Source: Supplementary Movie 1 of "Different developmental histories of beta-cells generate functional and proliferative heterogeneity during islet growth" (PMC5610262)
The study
The authors follow beta-cells of the zebrafish primary islet (the first islet to form in the pancreas) from embryo to juvenile, using lineage tracing, proliferation markers and calcium imaging to study how individual cells contribute to islet growth and function.

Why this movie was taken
It is part of the basic description of beta-cell function at an early larval stage. An islet was dissected from a 4 days post-fertilization Tg(ins:GCaMP6s); Tg(ins:mKO2-nls) larva, embedded in a fibrin gel and imaged live by confocal microscopy. Beta-cells express the calcium sensor GCaMP6s (green, brighter when intracellular calcium rises) and a nuclear mKO2 label (red). The bath starts at 5 mM glucose (basal); glucose is then raised to 10 and 20 mM, and finally 30 mM KCl is added to depolarize the cells, without changing the solution. The label at top left gives the current condition. Single panel; scale bar 10 µm. The frame interval is not stated and no clock is printed.

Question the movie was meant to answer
Does calcium in individual beta-cells change under each condition, in which cells, and how do cells compare with each other?

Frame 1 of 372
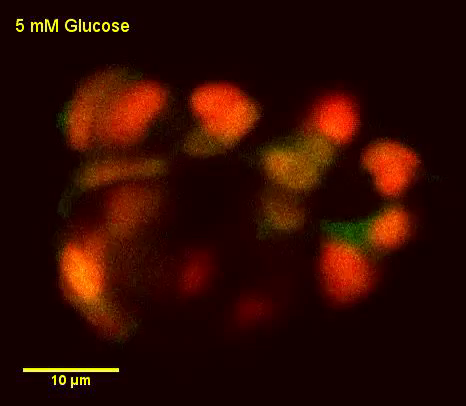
The beta-cells of this 4-day larval islet are close to rest in 5 mM glucose: GCaMP6s is dim in nearly every cell, while mKO2 marks roughly a dozen nuclei, fainter where they lie partly out of the focal plane. The sensor shows best in a wedge of cytoplasm between two neighbouring nuclei at the islet's edge and, weakly, in a cluster of cells nearer the middle. One frame cannot say whether those cells hold more calcium or simply more sensor, so each cell must be judged against its own baseline. The unlabelled gaps probably hold other endocrine cells or beta-cells outside this plane.

In beta-cells generally, glucose metabolism raises the ATP/ADP ratio, which closes K-ATP channels; the membrane depolarizes, voltage-gated calcium channels open, and the calcium that enters triggers insulin release. Gap junctions can spread this excitation between neighbours. At low glucose, open K-ATP channels keep the membrane polarized and calcium low, consistent with the weak signal here.

The steps to 10 and 20 mM glucose will test which cells can couple sugar to calcium. KCl depolarizes the membrane directly, so a cell that answers only KCl has working calcium entry and sensor but did not respond to glucose.

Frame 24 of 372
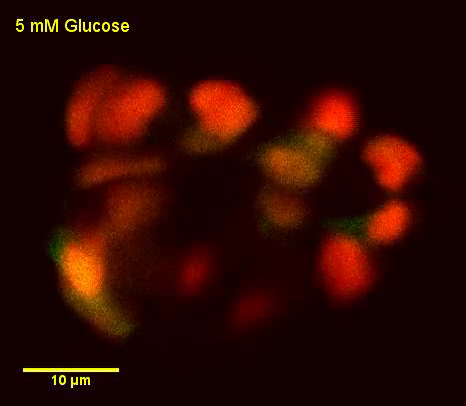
Even in 5 mM glucose, calcium in these beta-cells is not fixed, and one cell moves against all the others. At the islet's edge, in about the last ten frames, one beta-cell brightens in the cytoplasm on both sides of its nucleus. Everywhere else GCaMP6s sinks gradually: by roughly 40% in the wedge, a third in the rim of the paired cells, and a fifth to a quarter in the central cluster and the nearby edge cell, while mKO2 in the nuclei falls far less or not at all.

The brightening cell probably admits a little calcium through voltage-gated channels, either from spontaneous depolarization or because it has a lower glucose threshold. The shared decline suggests a common cause: the cells may be coming to rest after the stimulation of dissection and mounting, with pumps clearing calcium, or bleaching and slight focal drift may contribute. Bleaching cannot explain the one rise. That rise does not spread visibly to neighbours, so this basal activity looks local rather than islet-wide.

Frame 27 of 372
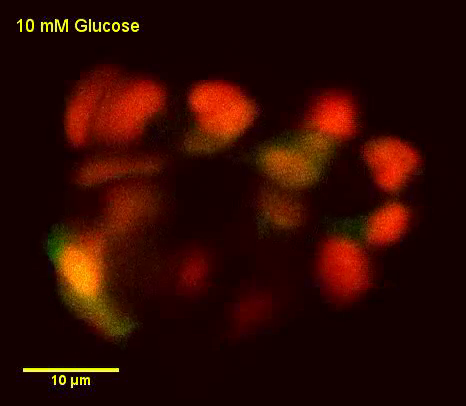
The beta-cells have not yet visibly answered the step to 10 mM glucose. Two frames after the label changes, GCaMP6s in the central cluster, the wedge and the cells around the rest of the islet is about where it was in 5 mM. The islet is jolted and distorted as the glucose goes in, so brief edge signals at that moment are motion, not calcium.

The edge cell that was already active stays the brightest. The outer cap of its cytoplasm is perhaps a touch stronger, but the cell rose before the switch and the focus may have shifted slightly, so glucose cannot be credited.

Some delay is expected: glucose must diffuse through the fibrin and into the islet, enter the cells and be metabolized before K-ATP channels close. In mammalian islets this often takes a minute or more. With the frame interval unknown, this silence probably reflects that lag and does not yet show that any cell is unresponsive.

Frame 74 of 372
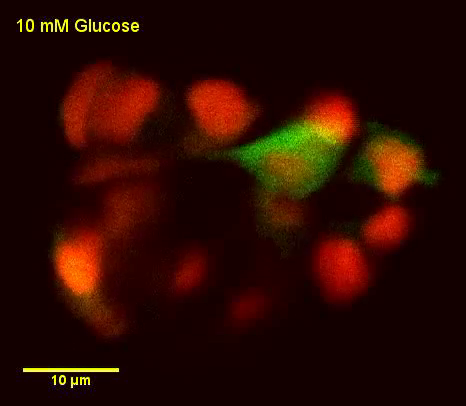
Individual beta-cells now fire calcium transients in 10 mM glucose, at different times. First, one of the paired edge cells lights up briefly in the cytoplasm beside its nucleus, around frame 43, then falls back. The lower central cell follows abruptly near frame 60, bright down to its tapered end, and is fading by the time its upper neighbour flares. That upper cell jumps within a single frame, at about 71, and the nearby edge cell one frame later; both are still high, GCaMP6s filling the cytoplasm around a dimmer nucleus.

These rises exceed those of the same cells in 5 mM, so glucose has probably closed enough K-ATP channels to bring them to threshold, each after its own delay. The decay of the first two, within about ten frames, suggests bursts of channel opening followed by calcium clearance. The late pair could be gap-junction coupled or coincident; most other cells stay quiet, so no islet-wide wave is visible.

The edge cell active earlier dims, brightens a second, weaker time around frames 48-64, and dims again. It seems to cycle on its own schedule, already begun in 5 mM, although its nucleus also brightens slightly, so focus may add to the second rise.

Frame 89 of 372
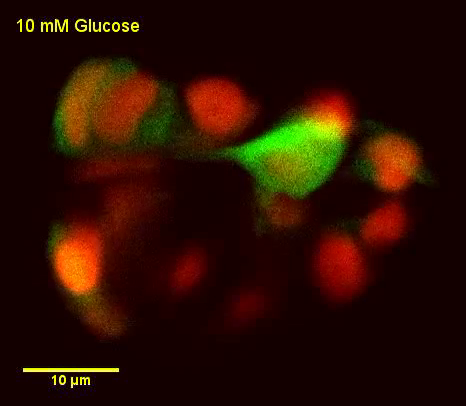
The upper central beta-cell is now holding its calcium high in 10 mM glucose, as a first peak followed by a second, larger climb. GCaMP6s dips by about a sixth around frame 80, then strengthens throughout the cytoplasm, out to the tapered end, without returning to rest. Calcium entry is outpacing clearance, probably through closely repeated or prolonged channel opening. Its brightest strip abuts the strongly labelled nucleus above, so that neighbour's cytoplasm may contribute.

The nearby edge cell that rose with it falls to about half its peak and only begins to recover in the last two frames, which weakens the idea of tight coupling, though it does not exclude a weak junction.

A second site joins in: both paired cells at the opposite edge climb from near rest within a few frames, at about 77-80, then keep rising. They could share current through gap junctions or reach threshold independently. The cell between them and the active centre shows no clear rise, and the lower central cell stays dim, so recruitment remains patchy, with no wave visible in this plane.

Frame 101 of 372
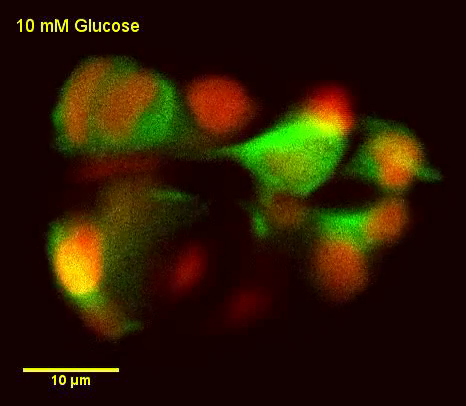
Most beta-cells visible in this plane now raise calcium in 10 mM glucose, and they join in a rapid sequence that crosses the islet. The nearby edge cell, which had faded, climbs again and jumps in the same frame in which its neighbour, the wedge, leaves rest, at about 92; the wedge then stays up. A sliver of cytoplasm beside the lower central nucleus lights a frame later, a thin strip farther inside at about 95, diffuse signal around it over the next few frames, and the formerly spontaneous cell on the far edge at about 99-102. The wedge's recovery shows that its earlier dimming in 5 mM was not only bleaching.

The sequence runs from cell to nearby cell, roughly 25 µm in about ten frames, so excitation may have been relayed through gap junctions or by a diffusing signal. Closely spaced thresholds under the same glucose would look similar, and one pass cannot separate them. The paired cells rose just before the wedge and stay high, so the sequence does not include every cell.

The upper central cell holds its plateau. The upper cell between the pair and the active centre, and two faint inner nuclei, still show no clear rise.

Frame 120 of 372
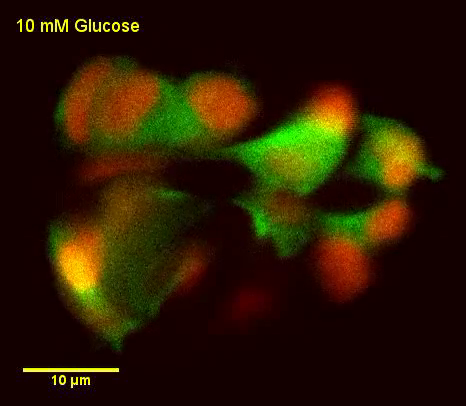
The 10 mM response reaches cells that had been silent while several early responders fall. The upper beta-cell between the paired cells and the active centre gradually gains GCaMP6s signal, first on the side facing the pair and then faintly around its far rim. With its neighbours already active, gap-junction current could have helped it to threshold, but a slower response of its own to glucose fits as well.

Near the lower central nucleus the lit sliver lengthens, and from about frame 113 a lobe of cytoplasm below it brightens and is still climbing. Signal also reaches the flank of one faint inner nucleus; the other stays silent.

The wedge loses about a third of its signal after its fast rise, the formerly spontaneous cell eases from its peak, and the outermost paired cell loses over a third of its rim. Its partner's cytoplasm meanwhile keeps brightening, so the two cells that rose together already separate. The upper central cell only slips slightly. Channel activity is probably easing in the falling cells while pumps clear calcium. Some nuclear outlines also change, so focal drift may contribute. Cells overlap in activity without sharing one time course.

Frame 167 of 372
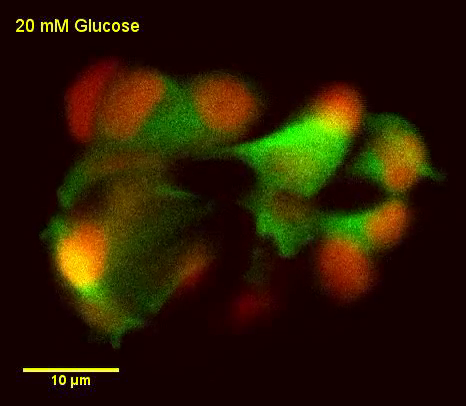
After the step to 20 mM glucose, beta-cells that were already active mostly stay active, a few late cells join, and no islet-wide surge appears. The lower central lobe has nearly finished its rise, and the wedge has begun to recover from its dip, before the label changes at frame 126, so 20 mM cannot be credited for their start. The wedge then climbs to about its earlier peak before easing, and the lobe stays lit but slowly dims. The upper central cell regains its plateau, and the nearby edge cell recovers gradually. Faster glucose metabolism probably keeps more K-ATP channels closed, but continued 10 mM activity could contribute.

A faint strip appears beside the last silent inner nucleus over frames 130-142 while that nucleus keeps its brightness, so this cell probably gives a weak late response. At about 153 cytoplasm next to the flat nucleus below the paired cells lights within four frames, again with steady mKO2, which points to a newly recruited cell. The flank of the other inner nucleus also brightens again.

The outermost paired cell goes on losing its GCaMP6s rim, a decline that began in 10 mM, and the pair's shared cytoplasm dims. More glucose therefore does not raise calcium everywhere.

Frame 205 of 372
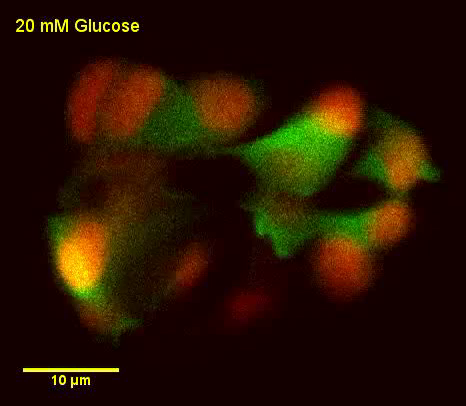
The beta-cells drift into a slow, uneven decline in 20 mM glucose, broken by small, brief recoveries. The wedge sinks until about frame 188, regains more than a third by frame 200, then falls again. The upper central cell and the pair's shared cytoplasm show smaller crests near frame 192, and the faint strip beside the last silent inner nucleus vanishes, returns weakly near 198 and fades. The upper central cell remains the most active, though its brightest GCaMP6s strip weakens overall. The nearby edge cell loses signal around its outer rim. The formerly spontaneous cell stays bright close to its nucleus.

The cell recruited below the pair loses more than half of its signal by about frame 175, so its response was a transient. The diffuse signal and thin strip inside the islet also fade.

Calcium entry probably weakens as channels inactivate or feedback potassium currents grow, and pumps bring calcium down while glucose stays high. The brief recoveries, with the nuclei nearly steady, show that the membranes can still fire. Bleaching or focal drift may add to the slow part of the fall.

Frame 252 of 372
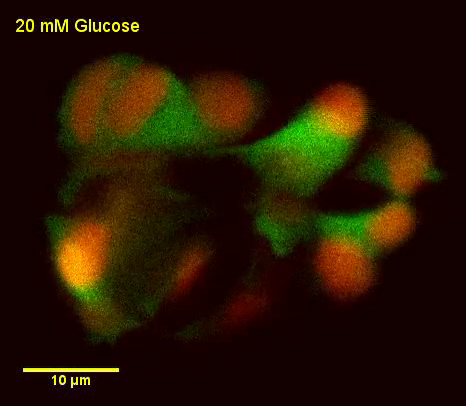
Several beta-cells fire again in 20 mM glucose, ending the decline, but not in step. The upper central cell reaches its lowest point near frame 218, recovers by a quarter within two frames, peaks near 226 and again near 248, and is falling at the end. The paired edge cells follow at about 225: within about eight frames GCaMP6s refills the outermost cell's rim and its partner's cytoplasm brightens; both then stay up. The formerly spontaneous cell and the diffuse signal beside it crest at about 234-240.

The mKO2 signal stays nearly level through these rises, so neither bleaching nor focus explains them, and the channels were not permanently inactivated. Calcium probably fell as entry paused and pumps cleared it, then rose when the membrane depolarized again, giving slow oscillations under constant glucose. The pair rising together once more, close to the touching upper central cell, is compatible with local coupling without proving it.

On the other side of the islet, timing differs. The wedge dips until about 236, then brightens; the nearby edge cell stays low, and the lower central lobe fades. A faint strip returns at both ends of the last inner nucleus from about 240, which supports a repeated weak response there.

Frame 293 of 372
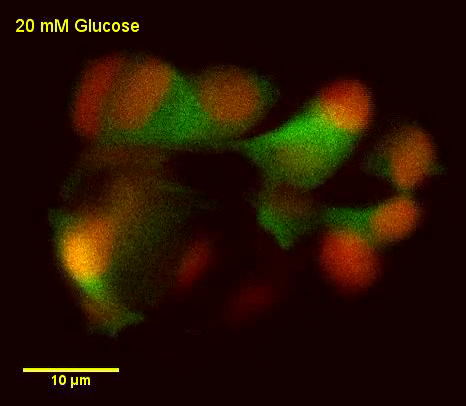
Individual beta-cells keep cycling calcium on their own schedules in constant 20 mM glucose, so neighbours now separate. The nearby edge cell fires a short transient at about frames 254-266: GCaMP6s fills its rim and the cytoplasm facing the centre, then falls back. The upper central cell beside it shows no matching rise. It has just dropped to about two thirds of its last peak, stays there through the neighbour's transient, and partly recovers only near 280, so the two are not locked together.

The wedge stays bright, then dims by nearly half after about 278, with the lower central lobe following. The paired cells split again: the outermost loses its rim while its partner's cytoplasm stays lit, and the cell beside them slowly brightens around its far rim. This weakens my case for tight coupling in that pair; any gap junction there is probably too weak to impose a common time course. Each cell probably balances K-ATP closure, calcium entry and clearance differently.

The strip near the last silent inner nucleus fades, returns weakly at about 270 and fades again, but that nucleus also blurs, so focal drift may contribute.

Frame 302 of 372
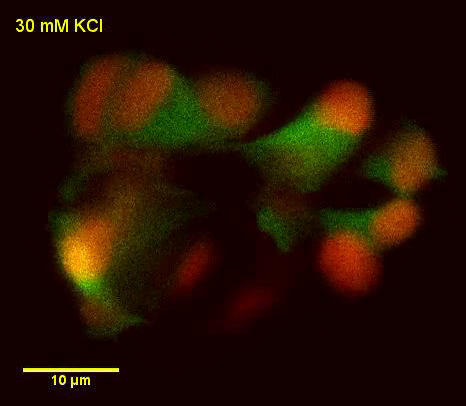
The beta-cells are still winding down from 20 mM glucose and show no visible response to KCl yet, since the KCl condition begins only in this last frame. The upper central cell falls again, losing about a fifth of its GCaMP6s signal through its cytoplasm, mostly late and before the KCl label. The lower central lobe weakens too, while the wedge holds nearly steady at a low level. Probably calcium entry is easing and pumps are catching up, although slight shifts in nuclear outlines leave room for focal drift.

The nearby edge cell regains a little signal in the cytoplasm facing the centre, and the outermost paired cell recovers a faint rim while the pair's shared cytoplasm dims. Both small gains begin before the label changes, so KCl cannot be credited.

KCl joins the glucose already present and must diffuse through the fibrin, but it bypasses metabolism, so any depolarization should follow quickly once it arrives.

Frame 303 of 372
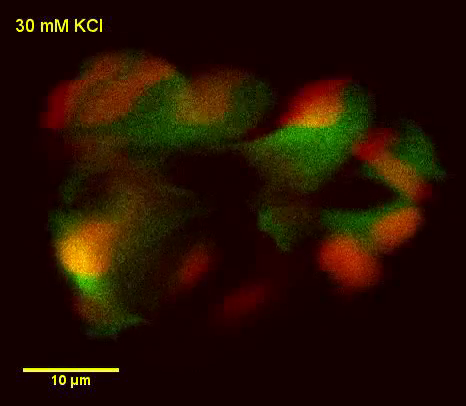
The beta-cells show no clear calcium response to KCl yet; the islet is physically disturbed, most likely as the solution is added. The mKO2 nuclei of the upper central cell, the nearby edge cell and the outermost paired cell are suddenly displaced or sheared relative to their own GCaMP6s signal. Cells cannot rearrange their nuclei within one frame, so the two markers were probably recorded at slightly different moments during the jolt. The newly exposed sensor signal beside the upper central and edge-cell nuclei is therefore not evidence of calcium entry.

Where the tissue moved less, the wedge, the lower central lobe and the formerly spontaneous cell keep nearly the same GCaMP6s brightness, and the faint inner nuclei gain no surrounding signal. Potassium has probably not yet reached the cells at a depolarizing concentration. The test of calcium entry must wait until the islet settles, and this silence does not mark any cell as unable to respond.

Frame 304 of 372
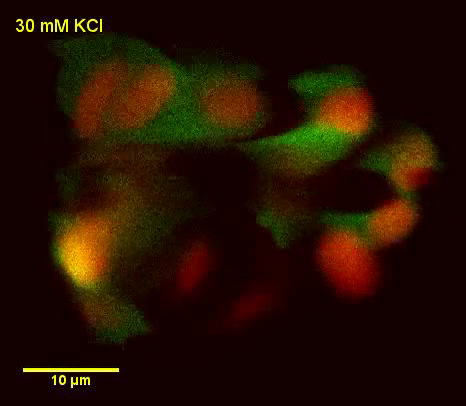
The islet is still being jolted, and its beta-cells show no calcium rise that can be credited to KCl. The mKO2 nuclei of the paired cells and the upper central cell are back in compact, rounded outlines, which supports my reading that their displacement was motion and not cell rearrangement. The sensor outlines are now the displaced ones, and the nearby edge cell's nucleus is still sheared.

GCaMP6s surrounds both paired nuclei, including a broad outer rim, and caps the far side of the upper central nucleus, separated from its main cytoplasm. These could be the first sign of depolarization, but cytoplasm displaced or newly exposed by the movement is the likelier explanation. The upper central cell's main cytoplasm narrows without brightening.

The wedge and lower central lobe stay near their previous level or slightly dimmer, and the faint inner nuclei still lack surrounding signal. Potassium probably has not yet depolarized most cells; a real response should persist once the islet is still.

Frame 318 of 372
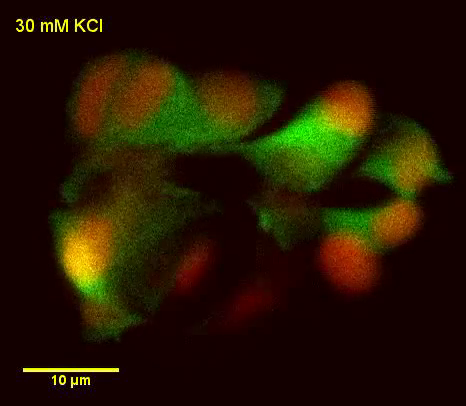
The beta-cells now begin a shared calcium rise in KCl, tighter in time than their staggered responses to glucose. For roughly ten frames after the islet settles, GCaMP6s stays flat or slips slightly. Then, from about frame 315, the upper central cell climbs first, with the nearby edge cell and the far flank of the cell beside the pair starting about the same time; the shared cytoplasm of the pair, the formerly spontaneous cell and the wedge follow two or three frames later. In the last frame the lower central lobe and the flank of one faint inner nucleus just begin to rise. The nuclei barely move, so motion cannot explain it.

High external potassium probably depolarizes all these membranes, opening voltage-gated calcium channels without needing metabolism or gap-junction relay. The delay and the small differences in onset fit diffusion through the fibrin and into the islet. Cells that had faded in 20 mM glucose can therefore still admit calcium.

The other inner nucleus shows no clear rise yet. The outer rim of the pair and the upper central cap vanished as the islet settled, confirming they were motion, not early depolarization.

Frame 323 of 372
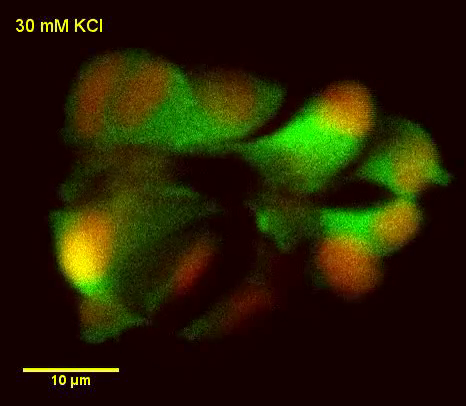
The KCl response keeps building and now takes in every labelled beta-cell I can follow in this plane, as expected if potassium is still accumulating and holding all the membranes depolarized. GCaMP6s climbs steadily, with no cell falling back. The wedge gains most clearly. The upper central cell's bright zone widens, and the paired cells, the cell beside them and the formerly spontaneous cell rise alongside. The lower central lobe, which lagged in the last note, now brightens too.

Both faint inner cells join. Along the flank of one inner nucleus, signal climbs from almost nothing to a clear band about as bright as it reached in glucose. At the end of the other, a strip of cytoplasm emerges from frame 319. Both probably belong to beta-cells with working calcium entry; the second answered glucose only weakly. Their nuclei brighten by only about a tenth, so focus can explain little of this.

The other nuclei look more mixed with sensor signal, probably from brighter cytoplasm above and below them. Cells still differ in brightness, which may reflect sensor level or focal depth as much as calcium.

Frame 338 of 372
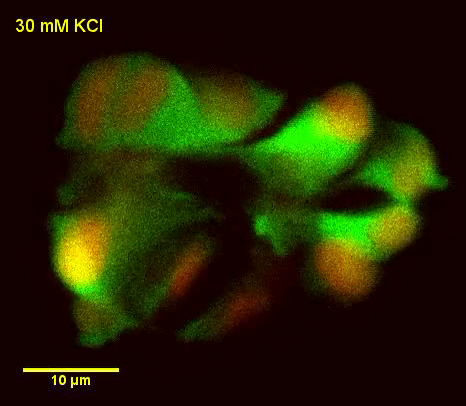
The beta-cells hold calcium high under KCl, with the rise slowing towards a shared plateau and no visible cell returning to rest. The wedge and upper central cell gain a little more GCaMP6s signal and then level off, while the paired cells and the cell beside them stay lit. The slower cells catch up: the nearby edge cell and the lower central lobe, including the sliver beside it, gain a further third or more before flattening. This differs from the cells' independent cycling in 20 mM glucose. High potassium probably holds the membranes depolarized, so they cannot repolarize between bursts, and continued calcium entry roughly balances pumping. The brightest cytoplasm of the upper central cell and wedge is at the display limit, which would hide any further rise.

Both faint inner cells strengthen slightly and then stay level, the one with signal along its nuclear flank as clearly as the one with a strip at its end. A sustained signal in both supports a KCl response in each, although small changes in nuclear outline leave room for a minor focal contribution.

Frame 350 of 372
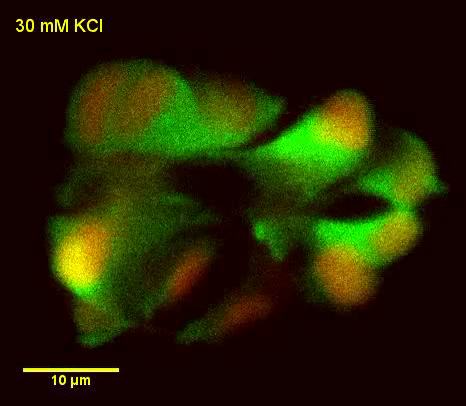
The beta-cells stay on their KCl plateau: none returns to rest, fires a separate transient or newly joins in. GCaMP6s stays strong in the upper central cell, the wedge, the nearby edge cell, the pair with its neighbour, and the formerly spontaneous cell. Cells that cycled apart in 20 mM glucose thus remain high together, as expected if potassium keeps every membrane depolarized. Calcium entry through channels that have not inactivated probably still balances pumping.

At most, the nearby edge cell and the formerly spontaneous cell ease slightly. Partial channel inactivation would do this, but so would bleaching, and the islet shifts by about half a micrometre as a whole, so a change of focus is equally possible.

Both faint inner cells keep their signal without change, the band along one nuclear flank as well as the strip at the end of the other. This further supports a sustained KCl response in each.

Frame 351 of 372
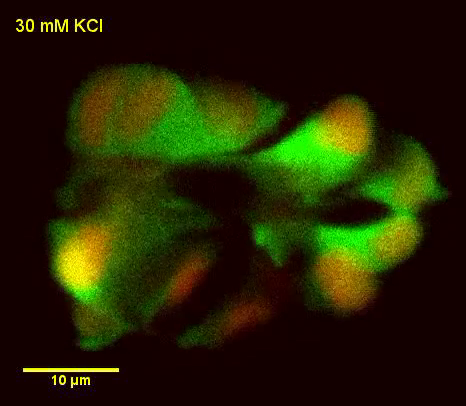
The beta-cells stay on their KCl plateau through this single frame step, and no cell clearly gains or loses calcium. GCaMP6s remains strong in the upper central cell and the wedge, and the nearby edge cell, the pair with its neighbour and the formerly spontaneous cell all stay lit.

What changes is the islet's position. Nuclei and their surrounding cytoplasm shift together in the same direction, so the gel or islet probably moved, with no sign of cells contracting or rearranging. The slight dimming in the pair's shared cytoplasm and the small extra patch beneath the upper central cell arrive with that shift, so a change of focal plane explains them better than calcium does.

The strip beside one faint inner nucleus and the band along the flank of the other both persist. The sustained signal remains consistent with potassium holding the membranes depolarized.

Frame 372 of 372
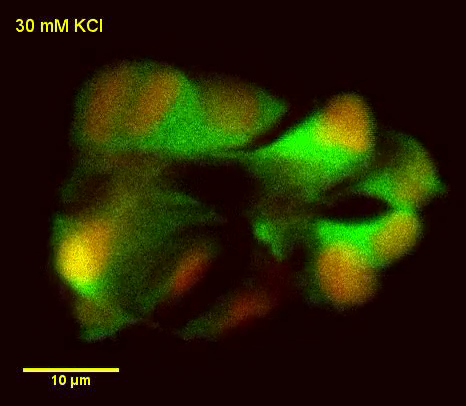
The beta-cells end the movie still on their KCl plateau, with no return to rest, separate transient or new recruit. GCaMP6s stays strong in the upper central cell and the wedge and remains raised in the other responders, so calcium entry through channels that have not inactivated probably still balances clearance. The formerly spontaneous cell and the lower central lobe ease at most slightly, and the strip beside one faint inner nucleus weakens. The islet drifts slowly as nuclear outlines change, so focus or bleaching could explain these losses as well as partial channel inactivation. The band along the other inner nucleus stays far above its level before KCl, so that cell too responded and holds its calcium.

Across the movie, glucose drove staggered, cell-specific calcium activity, whereas KCl raised all the beta-cells followed here within a few frames of one another. Their calcium-entry machinery therefore works broadly, so the staggering probably arises upstream, in glucose metabolism, K-ATP closure or excitability, with coupling that is at most local and partial. Because KCl was added on top of glucose, its plateau is not a pure potassium response.

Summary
Beta-cells turn glucose into calcium entry: metabolism closes K-ATP channels, the membrane depolarizes and voltage-gated calcium channels open. GCaMP6s reports the calcium, though not the steps upstream. The frame interval is unknown, so times are frame numbers.

In 5 mM glucose nearly all cells dimmed slowly, but one edge cell brightened before any stimulus (by frame 24). The 10 mM label appeared at frame 25. After a lag, cells fired at different times (frames 43–80). Then recruitment crossed the islet within about ten frames (92–102), leaving most visible cells raised.

In 20 mM (label at 126) activity was prolonged and a few late cells joined (130–157). Cells then declined unevenly and cycled, partly in local groups (190–293), probably through shifting balances of entry and clearance.

KCl began at frame 302. After a jolt and a delay, calcium rose in all followed cells between about 314 and 319 and stayed high to frame 372, probably because the membranes stayed depolarized.

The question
The movie answers it partly. Calcium in individual beta-cells does change: it is mostly low in 5 mM with one spontaneous riser (frames 1–24), rises in most visible cells in 10 mM (43–120), and cycles in 20 mM (126–301). KCl raises every beta-cell that can be followed, including both faint inner cells (314–338). Cells differ in delay, duration and cycling under glucose, but respond much more alike to KCl.

Dose dependence is not settled, because the steps are cumulative, some rises seen in 20 mM began before its label, and late recruits could be slow responders to 10 mM. One focal plane, drift, bleaching, saturation in the brightest cells, overlap near the upper central cell and unequal sensor levels prevent ranking cells by absolute calcium.

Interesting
First, coordination looks local at best. In 20 mM the nearby edge cell fires a transient while the adjoining upper central cell does not (frames 254–266), yet the upper central cell and the paired cells tend to fluctuate together, and 10 mM recruitment ran from neighbour to neighbour. Isolated larval islets are reported to be uncoupled (PMC6300091) and adult islets poorly coupled (PMC6546968), whereas 4-day islets in the living larva show clear beta-cell coupling that depends on nerve activity (PMC9007585). Dissection may therefore have removed part of the coordination. I am confident of the asynchrony, much less of the cause. Comparing the same islet in vivo and after dissection, with dye transfer or connexin loss and fast volumetric imaging, would test it.

Second, one faint inner cell gives only weak, repeated signals, first seen in 20 mM (from about frame 130), yet a sustained one in KCl (319–372). It may need more glucose or more time, perhaps because it is younger. Confidence is low, since its cytoplasm lies near the edge of the focal plane. Volumetric imaging with a K-ATP blocker such as tolbutamide, then staining for maturity markers and birth-dating, would help.

Third, the edge cell active in 5 mM dimmed, rose weakly again, then brightened strongly in 10 mM (frames 24–101). It could have a low glucose threshold or spontaneous excitability. Confidence is moderate for the activity, low for the explanation. Longer basal recordings, lower glucose and diazoxide could separate these.

